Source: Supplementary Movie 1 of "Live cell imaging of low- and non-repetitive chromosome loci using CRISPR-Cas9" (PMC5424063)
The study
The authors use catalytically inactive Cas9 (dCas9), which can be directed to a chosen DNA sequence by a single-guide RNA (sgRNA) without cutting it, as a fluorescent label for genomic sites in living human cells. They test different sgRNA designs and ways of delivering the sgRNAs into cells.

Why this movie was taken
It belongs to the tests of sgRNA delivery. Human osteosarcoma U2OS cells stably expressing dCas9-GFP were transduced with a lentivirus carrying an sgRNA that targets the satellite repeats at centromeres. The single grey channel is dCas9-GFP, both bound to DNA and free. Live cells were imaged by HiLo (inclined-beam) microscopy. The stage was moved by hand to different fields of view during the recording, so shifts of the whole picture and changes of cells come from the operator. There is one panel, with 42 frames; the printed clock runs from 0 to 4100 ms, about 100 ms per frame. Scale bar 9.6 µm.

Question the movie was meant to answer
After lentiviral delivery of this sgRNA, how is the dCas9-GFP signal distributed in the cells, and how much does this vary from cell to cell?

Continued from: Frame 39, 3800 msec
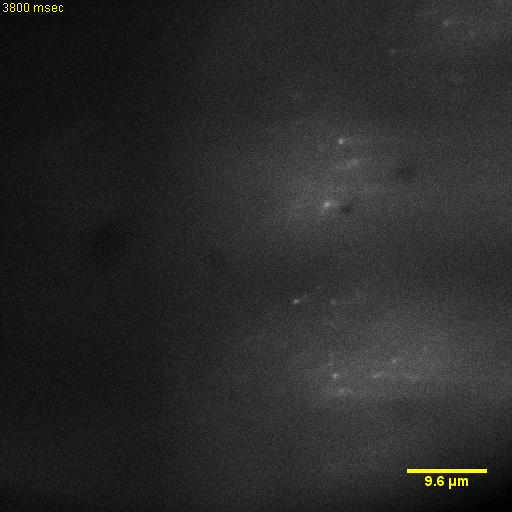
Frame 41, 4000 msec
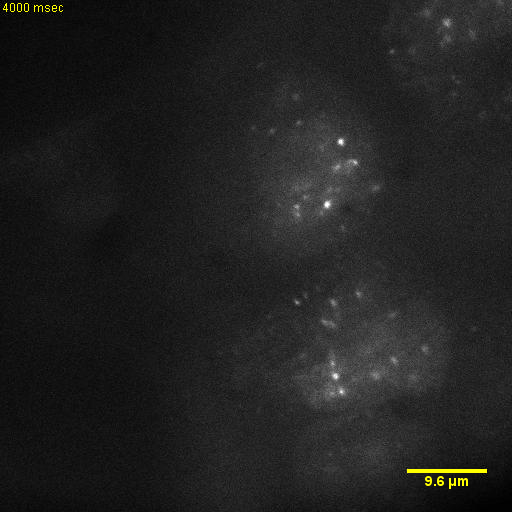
The guide has in fact loaded dCas9-GFP onto many satellite arrays in these cells, and the sparse foci and broad haze at 3800 ms were mostly motion smear. With the cells at rest by 3900 ms, foci sharpen exactly where their faint images lay. The haze draws in from the smeared surroundings to bounded nuclei without weakening inside them, so a free pool really is present. The upper nucleus shows about fifteen foci, two saturated. The lower has a dozen or so, mostly weaker; several lie beyond its clear haze and may belong to an overlapping nucleus. A third nucleus at the corner has about ten foci, most of them weak, while the haze below shows almost none. This range within one resting exposure supports real differences in loading, though array depth still contributes.

From 3900 to 4000 ms the cells stay put, yet some lower foci blur, another appears, and a close pair becomes a short rod. A small depth shift, perhaps with slight chromatin motion, explains this better than dCas9 exchange. The haze of every nucleus also falls by roughly a sixth, together with the background. That shared change reflects focus, illumination or bleaching rather than any one cell's free pool.

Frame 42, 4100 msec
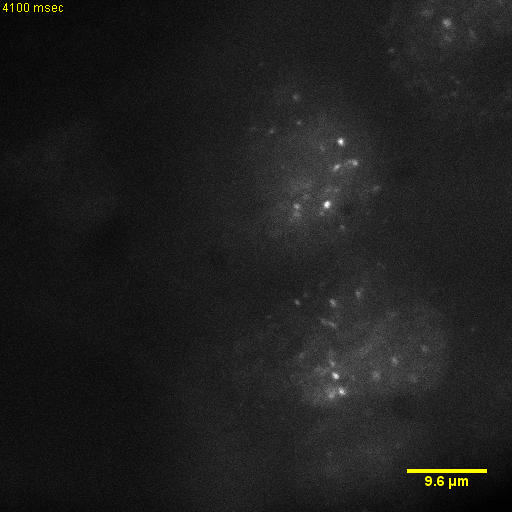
The satellite arrays keep their dCas9-GFP, and with the cells at rest their layout is almost unchanged. In the upper nucleus the two intense foci persist, while the lower member of a weak pair softens. In the lower nucleus several foci dim slightly as the border of the free pool becomes clearer. Haze drops by about 5–7% in every nucleus at once, so focus, illumination or bleaching fits this better than release. The short rod, about 2 µm long, persists but is thinner and fainter, so it remains either a close pair or one extended array. Several foci still lie above the clearer nuclear border, which strengthens the idea that they belong to another nucleus or to another depth.

Over the whole movie, the guide reached satellite DNA in most nuclei that could be examined, but the balance between bound foci and nucleoplasmic haze varied widely, and a few nuclei showed no clear arrays. Differences in sgRNA and dCas9-GFP supply probably contribute; without measuring either, and with depth and illumination shifting, the movie cannot apportion the causes.

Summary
In living U2OS cells, dCas9-GFP pairs with a lentivirally supplied guide and binds satellite DNA. Because the target repeats many times, bound complexes gather into foci that outshine unbound protein in the nucleoplasm. Labelling is established at 0 ms; the movie surveys cells rather than following its onset. The first central nucleus has a dozen or more foci over weak haze. Later nuclei range from intense foci with little haze (500 ms), through heavy foci with strong haze (1400–1500 ms), to weak foci nearly hidden by haze (2000 ms). A few show no clear arrays (0, 1000–1300, 2200 ms).

Arrays keep their spacing as the stage carries nuclei along, as expected for protein stably bound to chromatin-anchored centromeres. Doubled or streaked foci (1600, 2600, 3200 ms) come from stage movement during an exposure. Foci lost at 3400 ms return by 3600 ms, which fits a changing imaged depth better than release and rebinding. At 3900–4100 ms, resting cells again show unequal labelling side by side. Four seconds is too short to reveal slow dCas9 turnover, which other work puts at hours (PMC12805899).

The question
The movie answers this partly. It shows clearly that dCas9-GFP divides between discrete foci and a diffuse nucleoplasmic pool, and that most nuclei that could be examined have foci (0, 500, 1400, 2500, 3300, 3900–4100 ms). Apparent variation is wide: from none or few to about fifteen visible foci, from weak to saturated, with faint to strong haze. The best comparisons are neighbours within one resting exposure, especially 3900–4100 ms. The size of the variation is not measurable here, because depth, uneven illumination and possible bleaching alter both foci and haze, and smeared frames mislead. Without a centromere marker, guide reporter or no-guide control, the movie cannot confirm every focus or explain weakly labelled cells.

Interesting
1. Bound and free pools may vary separately. Strong foci occur with little haze (500 ms) and with strong haze (1400 ms), perhaps because guide and dCas9-GFP supplies differ independently. Moderate confidence, since depth contributes. Test: measure sgRNA and total GFP per cell, with z-stacks and a no-guide control.

2. Not every bright structure is a satellite array. A diffuse cell holds a 5 µm body (0 ms), and a hazy oval nucleus holds bodies mostly 1–2 µm across while sharp foci nearby are 0.6–0.8 µm (1000–1300 ms); both could be nucleolar dCas9-GFP. Similar bodies, and the perinuclear threads (2100–2200 ms), appear in the same cell line given a MUC4 guide. Moderate confidence. Test: a nucleolar marker and a no-guide control.

3. Some satellite signals are elongated or paired: a 2–3 µm array at 0 ms, and a rod with at least two points (3200–3400 ms), diagonal to the stage movement. They could be extended satellite blocks, adjoining centromeres or, for the closest pairs, replicated sisters. Confident in the shapes, not the cause. Test: co-image CENP-A or CENP-B and an S/G2 marker, with chromosome-specific FISH after fixation.

4. Some signals lie outside clear nuclear haze: an outlying focus (1400–1700 ms) and a round 1.5–2 µm body (3300–3600 ms). Either could be a micronucleus carrying a centromere, a defocused array or a cytoplasmic body. Low confidence. Test: z-stacks with DNA and lamin markers.

